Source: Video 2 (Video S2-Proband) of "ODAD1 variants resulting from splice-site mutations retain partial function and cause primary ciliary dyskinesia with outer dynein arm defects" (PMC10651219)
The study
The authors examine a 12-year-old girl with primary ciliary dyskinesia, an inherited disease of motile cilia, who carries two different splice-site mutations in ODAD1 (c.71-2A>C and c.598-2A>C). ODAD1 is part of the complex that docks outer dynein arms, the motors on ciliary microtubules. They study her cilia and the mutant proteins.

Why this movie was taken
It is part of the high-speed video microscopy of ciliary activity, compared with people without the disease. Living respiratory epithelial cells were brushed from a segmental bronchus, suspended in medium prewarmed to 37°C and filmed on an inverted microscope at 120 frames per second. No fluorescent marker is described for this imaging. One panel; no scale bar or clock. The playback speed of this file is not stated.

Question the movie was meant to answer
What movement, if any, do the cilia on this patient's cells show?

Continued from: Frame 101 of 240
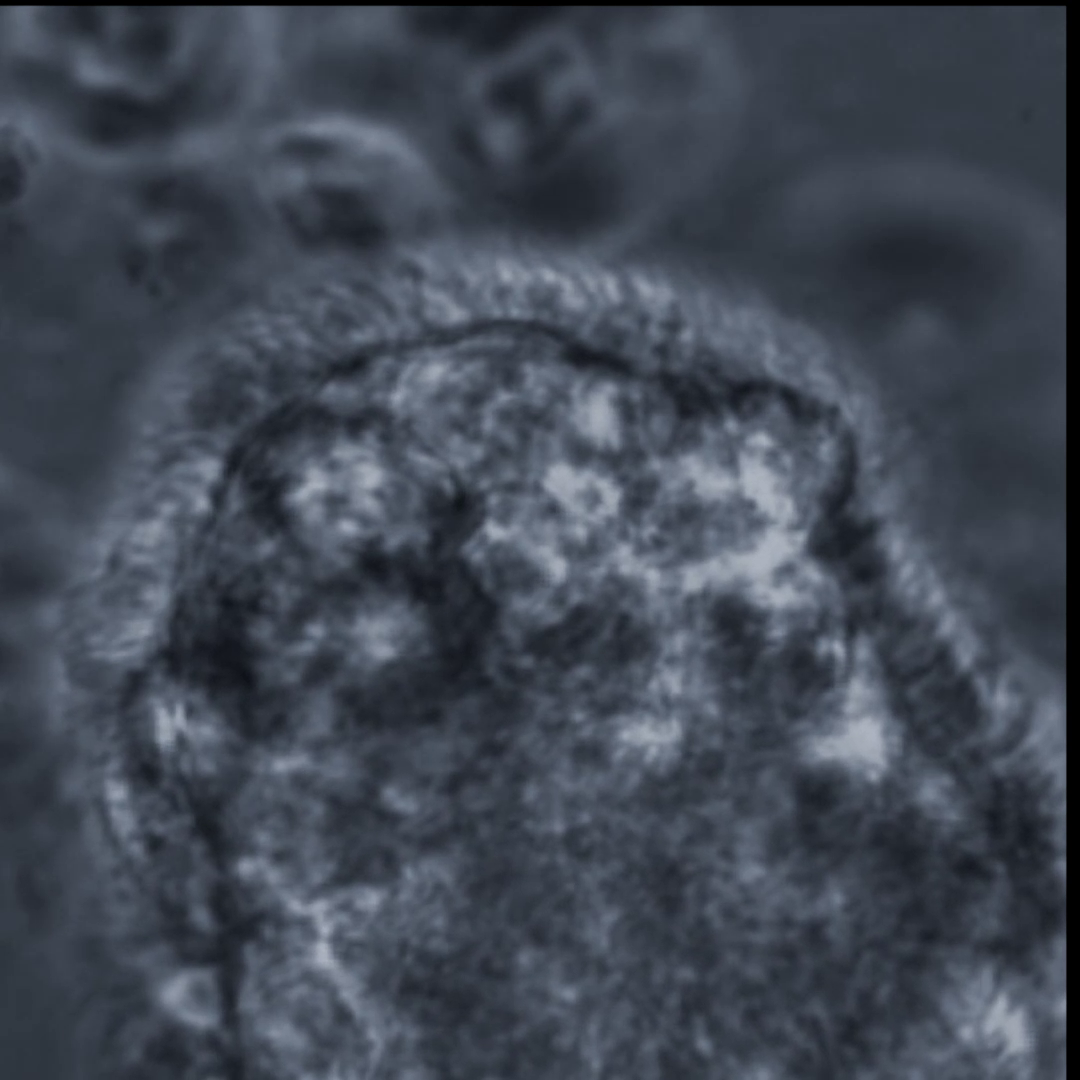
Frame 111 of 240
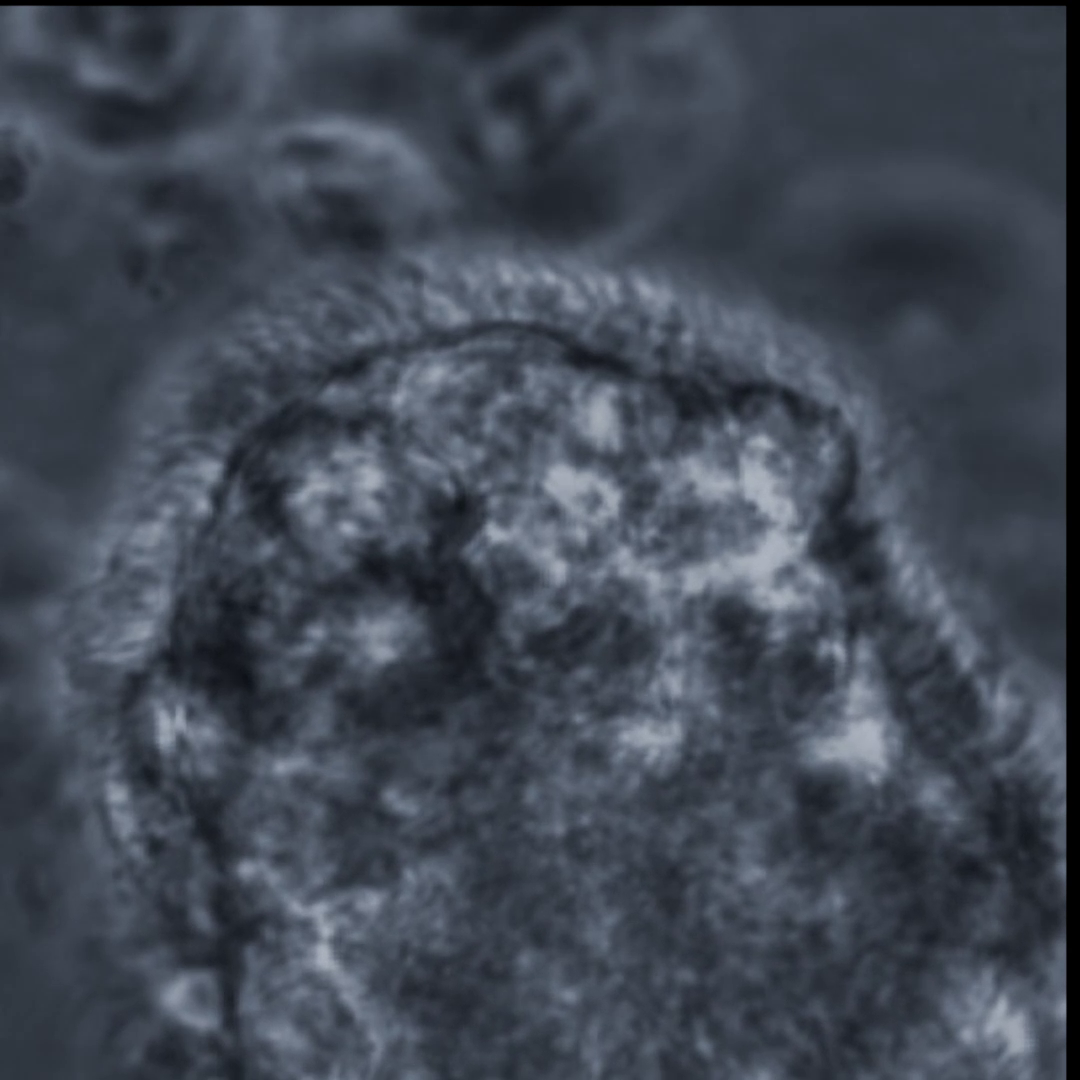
The cilia remain immotile: the leaning shafts over the crown keep their angle and spacing, the apical border holds its line, and neither flank shows a stroke, twitch or wave. If every recorded frame was kept, this adds about 0.08 s, for a total near 0.92 s, or roughly nine beats at ten per second. The out-of-focus loose cells differ only faintly in shading and are not carried along the fringe.

Even passive shafts should be jostled by the surrounding water, yet none visibly quivers. That is expected of intact axonemes: nine linked doublets make a cilium so stiff that heat should move its tip by only tens of nanometres, probably below what this microscope resolves. A visible bend would therefore need motor force or flow, and neither shows itself here. The stillness fits missing outer-arm drive, but still cannot exclude run-down after brushing.

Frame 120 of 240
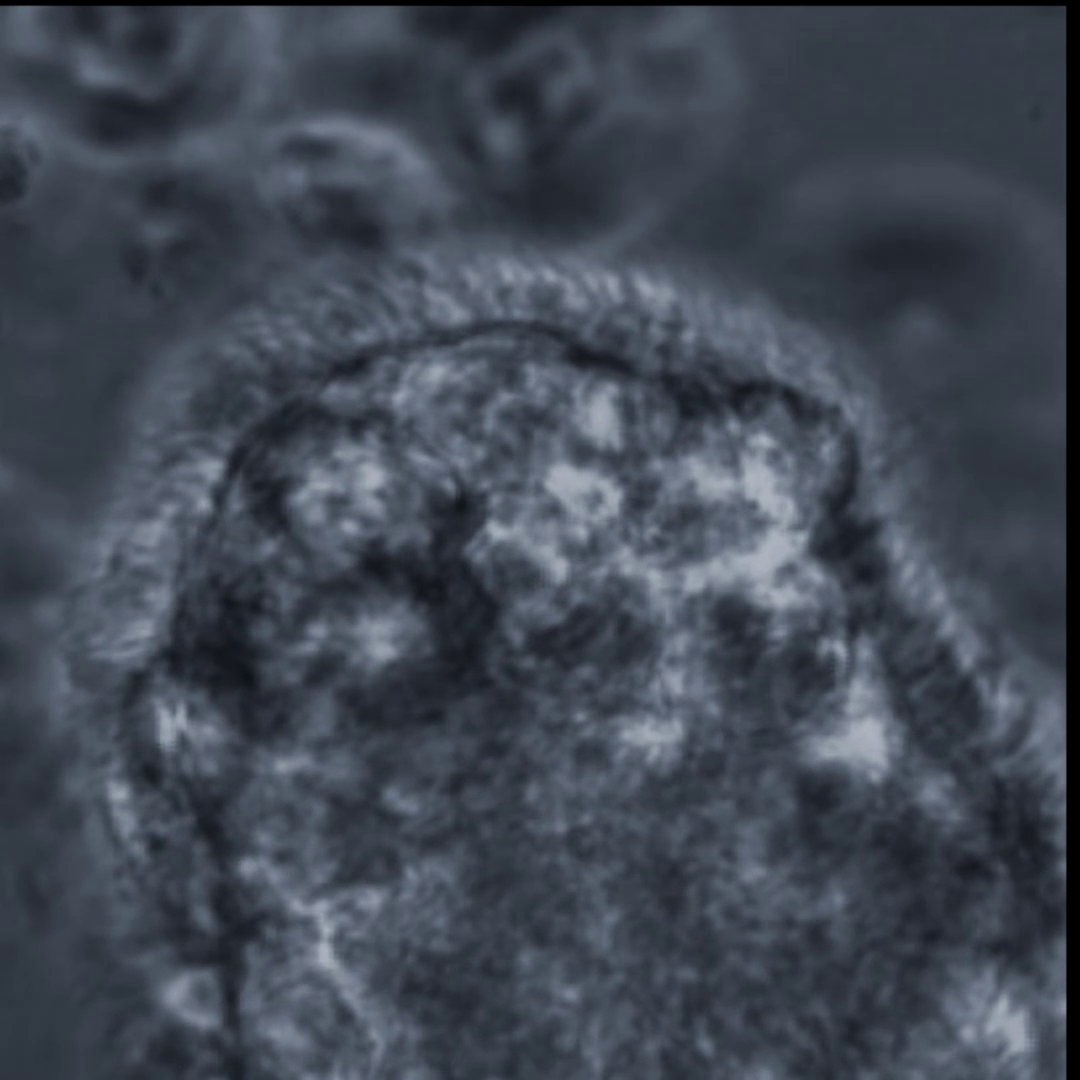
The cilia remain immotile: the shafts over the crown hold the same lean and spacing, and neither flank bends or passes a wave. If every recorded frame was kept, this adds about 0.08 s and brings the total to roughly 1 s, or about ten beats at ten per second. A faint particle is visible again in the open medium far from the fringe, but nothing near the cilia is being swept along.

Losing outer arms need not silence every cilium. In the alga *Chlamydomonas*, mutants lacking the ODAD1 counterpart still swim, with inner arms driving a slower beat. Human airway cilia generally depend more on their outer arms, and in other patients without them most cilia are still or only flicker. Complete stillness here therefore fits severe loss of outer-arm docking, although it still does not exclude run-down after brushing.

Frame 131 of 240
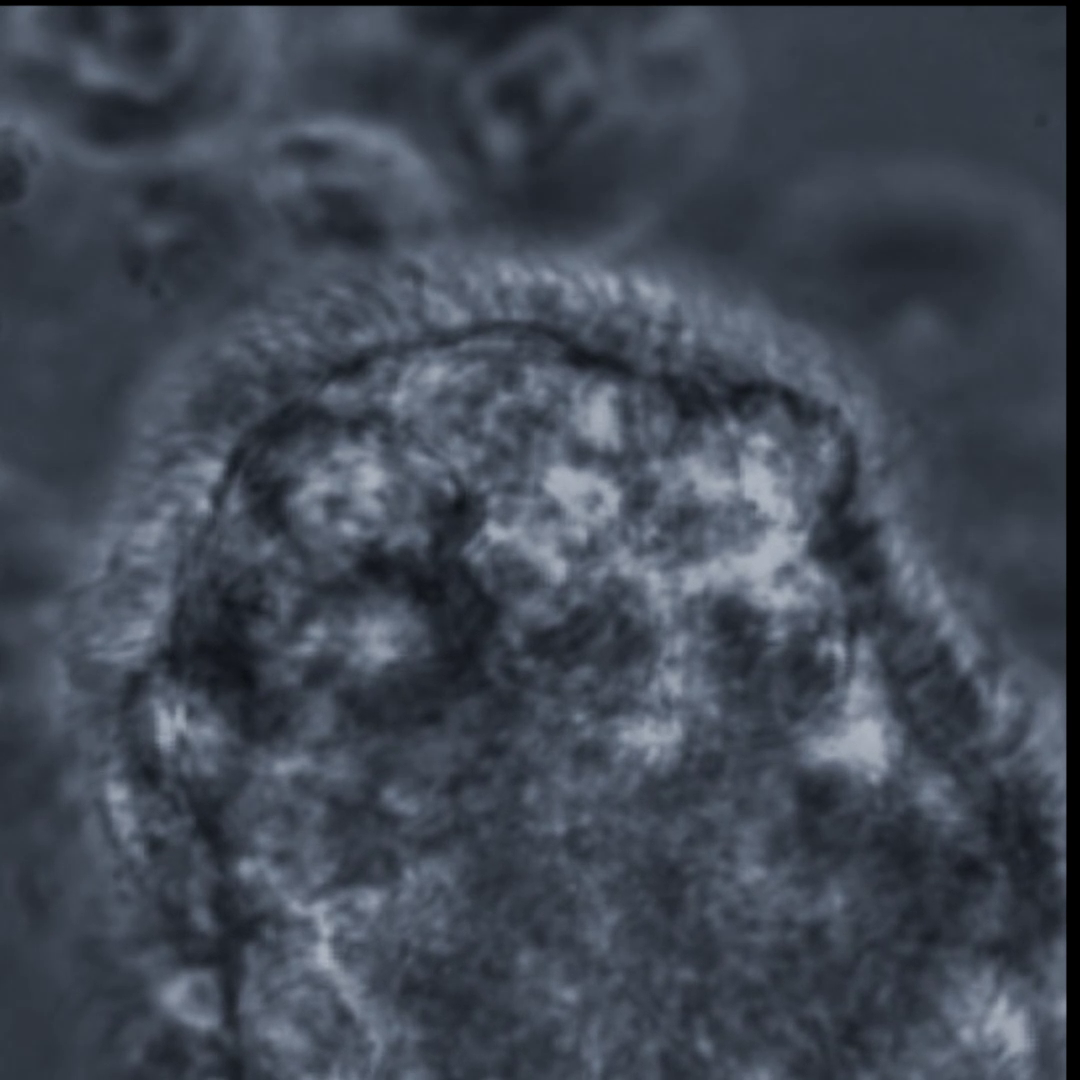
The cilia remain immotile: the shafts over the crown keep their lean and spacing, and neither flank bends or passes a wave. If every recorded frame was kept, this adds about 0.09 s, for a total near 1.1 s, or roughly eleven beats at ten per second. The small particle in the open medium has shifted slightly again, still with no sign of flow along the fringe.

The steady shared lean is a resting posture, and the axis each cilium would beat along is a separate property set by its basal body. In other multiciliated tissues, beating and the flow it creates help refine basal-body orientation, and cilia that move poorly from birth are often less well aligned. Airway cultures from other people with ODAD1 mutations had misoriented, irregularly spaced basal bodies (PMC13039848). The patient's cilia could therefore look parallel here yet have scattered beat axes, which would need electron microscopy of the basal feet to test.

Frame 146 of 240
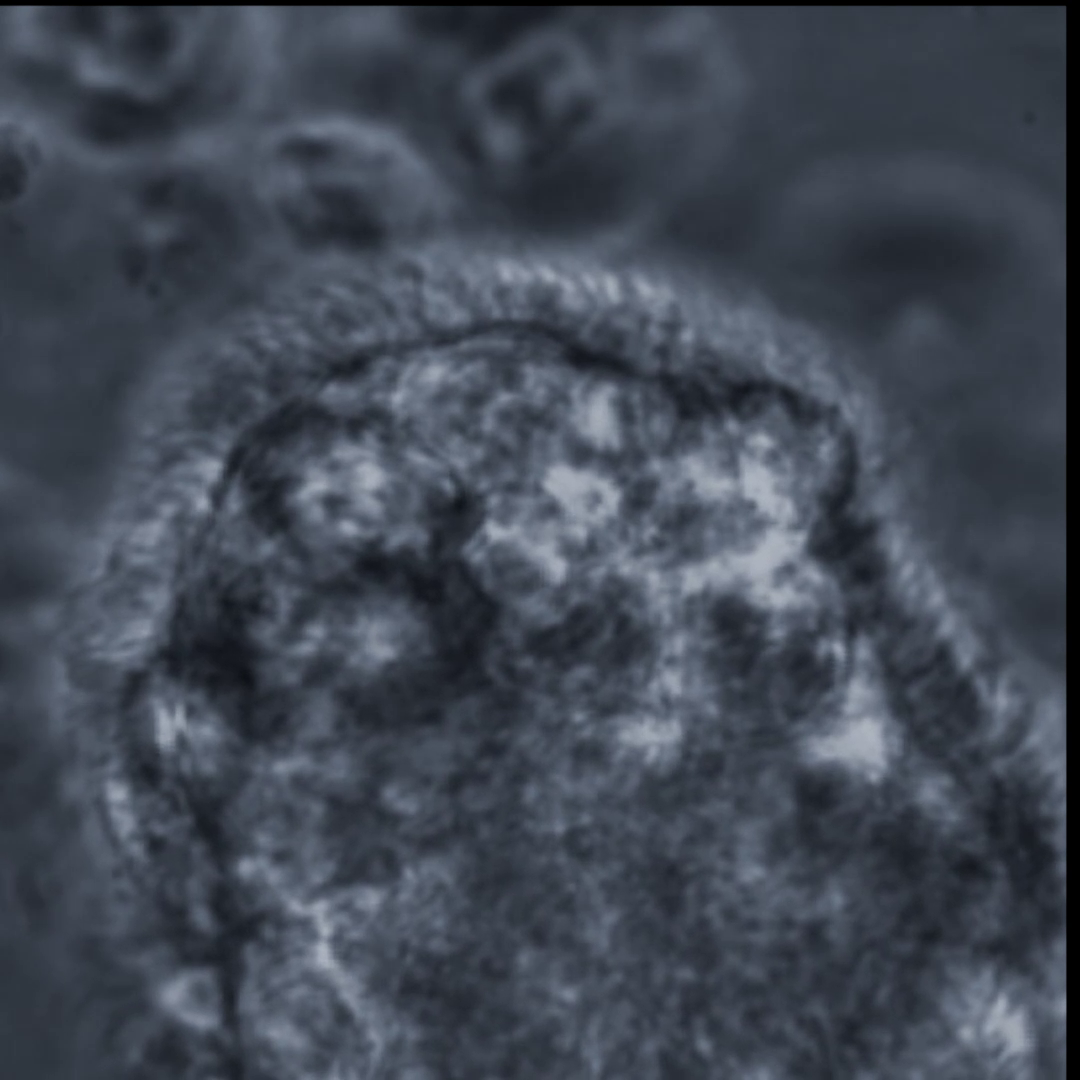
The cilia remain immotile: the shafts over the crown keep their lean and spacing, and neither flank starts a stroke, twitch or wave. If every recorded frame was kept, this adds about 0.13 s, for a total near 1.2 s, or about twelve beats at ten per second. Parts of the crown change brightness, but the shafts stay where they are and ring-like shading crosses the cells beneath as well, so this is probably an out-of-focus object rather than a weak beat. The small particle in the open medium moves slightly again, while the loose cells near the fringe stay put.

Both of the patient's mutations replace the A in the AG that normally marks the end of an intron. Such changes usually make cells skip an exon or splice at a wrong site, often yielding a truncated or unstable protein. Enough usable ODAD1 can rescue motion: in one mild case, a shortened protein still let cultured cilia beat at about six per second (PMC8835943). No beating patch appears along this edge, which fits little functional ODAD1, but the movie measures neither transcript nor protein, and run-down after brushing would look the same.

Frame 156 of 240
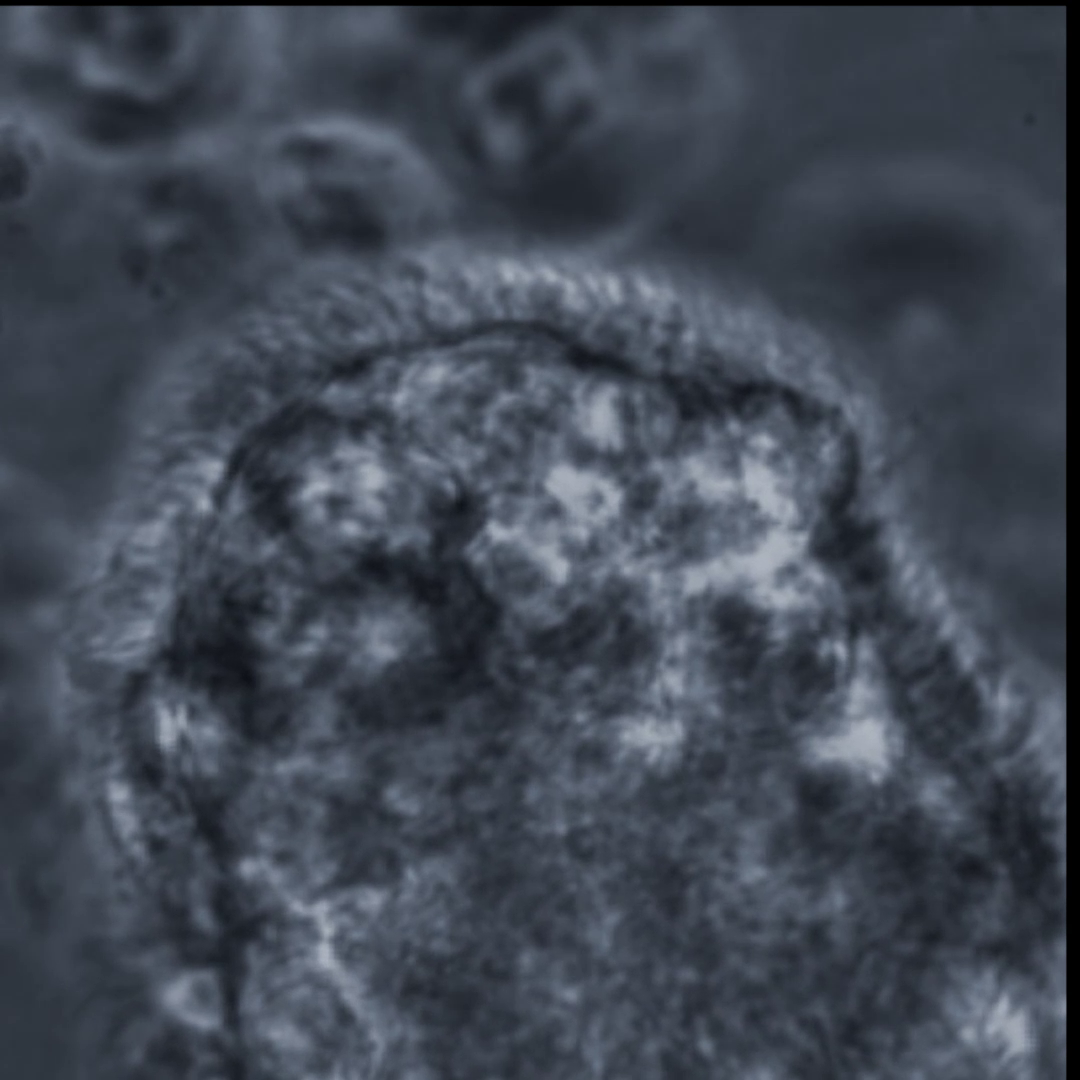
The cilia remain immotile: the shafts over the crown keep their lean and spacing, and neither flank bends, twitches or passes a wave. If every recorded frame was kept, this adds about 0.08 s, for a total near 1.3 s, or about thirteen beats at ten per second.

The kind of motion that is absent narrows the defect somewhat. In other forms of primary ciliary dyskinesia, loss of the central pair can leave cilia rotating, radial-spoke or ruler-protein defects often leave a stiff, shallow beat, and DNAH11 mutations can leave a fast, small-amplitude one. None of these appears here, so the stillness is more typical of a broad loss of outer-arm force. It does not single out ODAD1, since losing the outer-arm motors themselves, or the factors that preassemble them, can look the same, as can run-down after brushing.

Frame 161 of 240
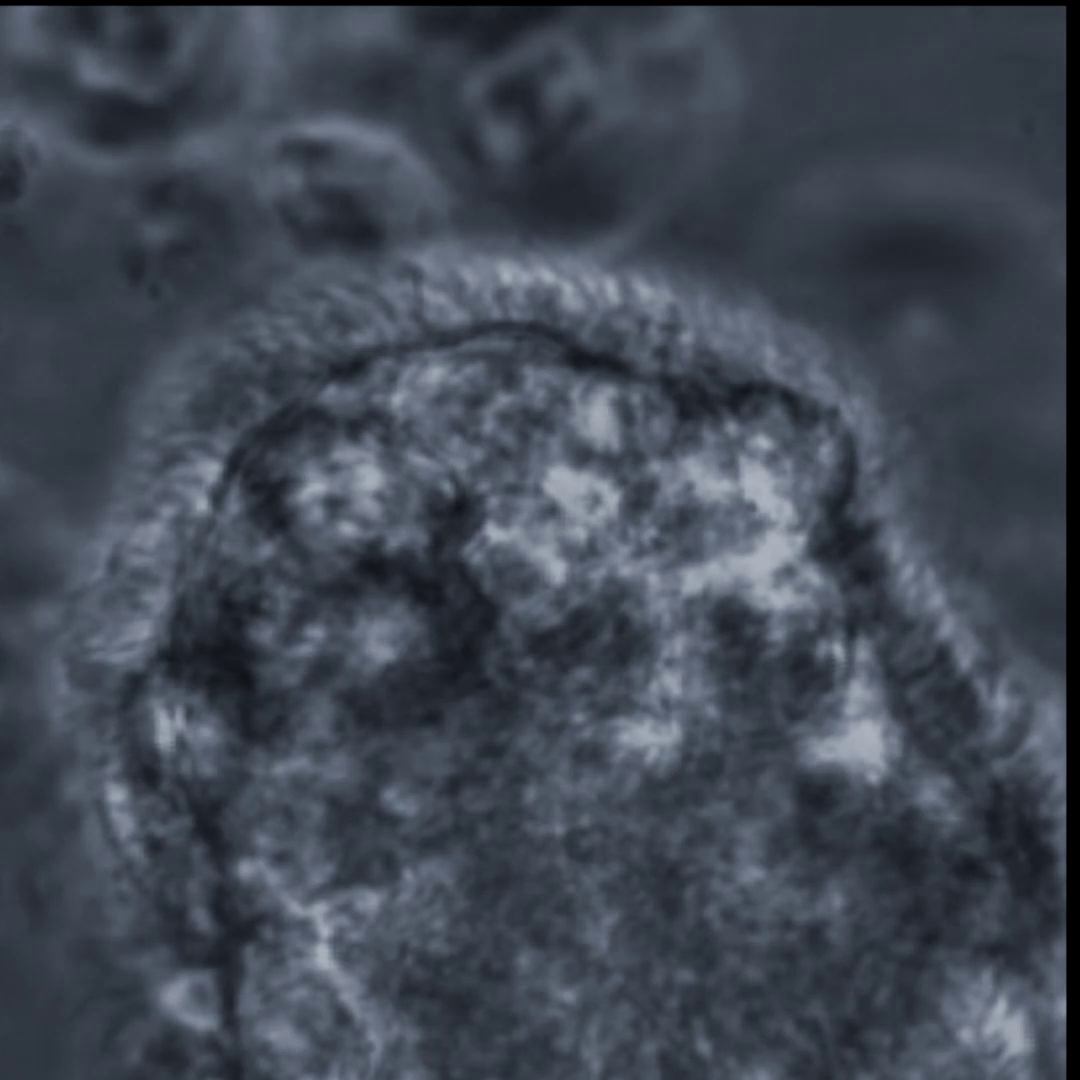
The cilia remain immotile: shafts over the crown keep their lean and spacing, and neither flank bends or passes a wave. If every recorded frame was kept, this adds only about 0.04 s, for a total near 1.3 s. That is less than half a beat at ten per second, but a healthy stroke would still sweep a tip several micrometres in that time, so movement should have shown. The small particle in the open medium shifts slightly again, while the granules beneath the cilia keep their places under a faint change of shading.

Inner arms, if present, may still be pulling. A bend needs dyneins on one side of the axoneme to win over those on the other, then switch sides, so weak or balanced forces could leave the shaft unmoved. The stillness therefore shows that no visible bending is produced, not that every motor is inactive, and run-down after brushing remains possible.

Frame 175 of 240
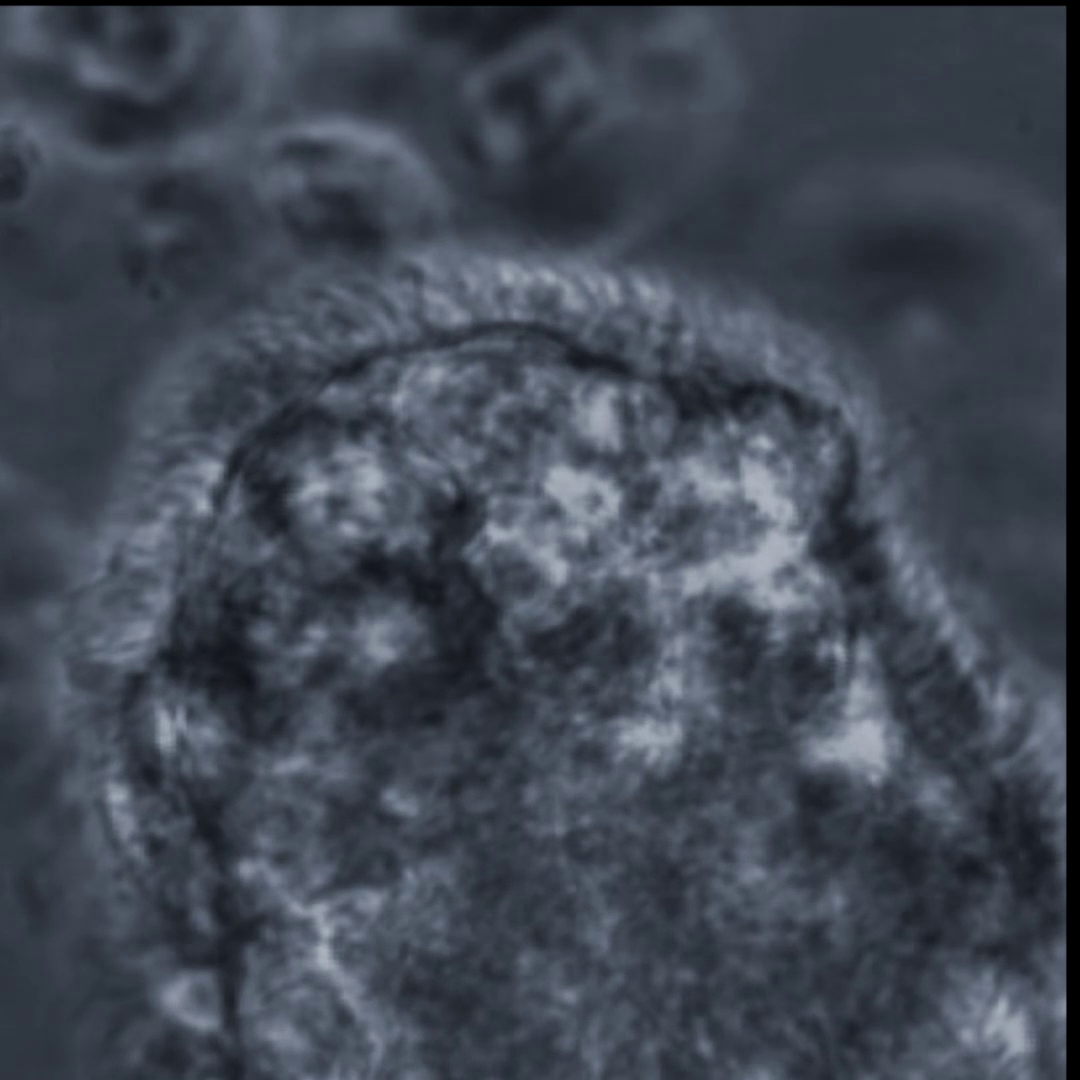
The cilia remain immotile: shafts over the crown hold the same lean and spacing, and the fringe on both flanks passes no wave. If every recorded frame was kept, this adds about 0.12 s, for a total near 1.45 s, so even cilia beating steadily at one per second should have completed a cycle. The crown's brightness shifts again as ring-like shading passes over fringe and cytoplasm, without carrying any shaft with it, so it should not be read as a slow stroke. One loose cell, well away from the fringe, alters slightly in outline, probably through drift or focus, and is not swept along.

The same docking defect can matter outside the airway. In embryos, motile cilia at the left-right organiser also use outer arms, and several other people with ODAD1 mutations have reversed organs (PMC13039848). The paper's supplement reports that this girl too has her heart and abdominal organs reversed, which fits weak embryonic cilia, although the movie itself cannot show it and run-down after brushing remains possible for these cells.

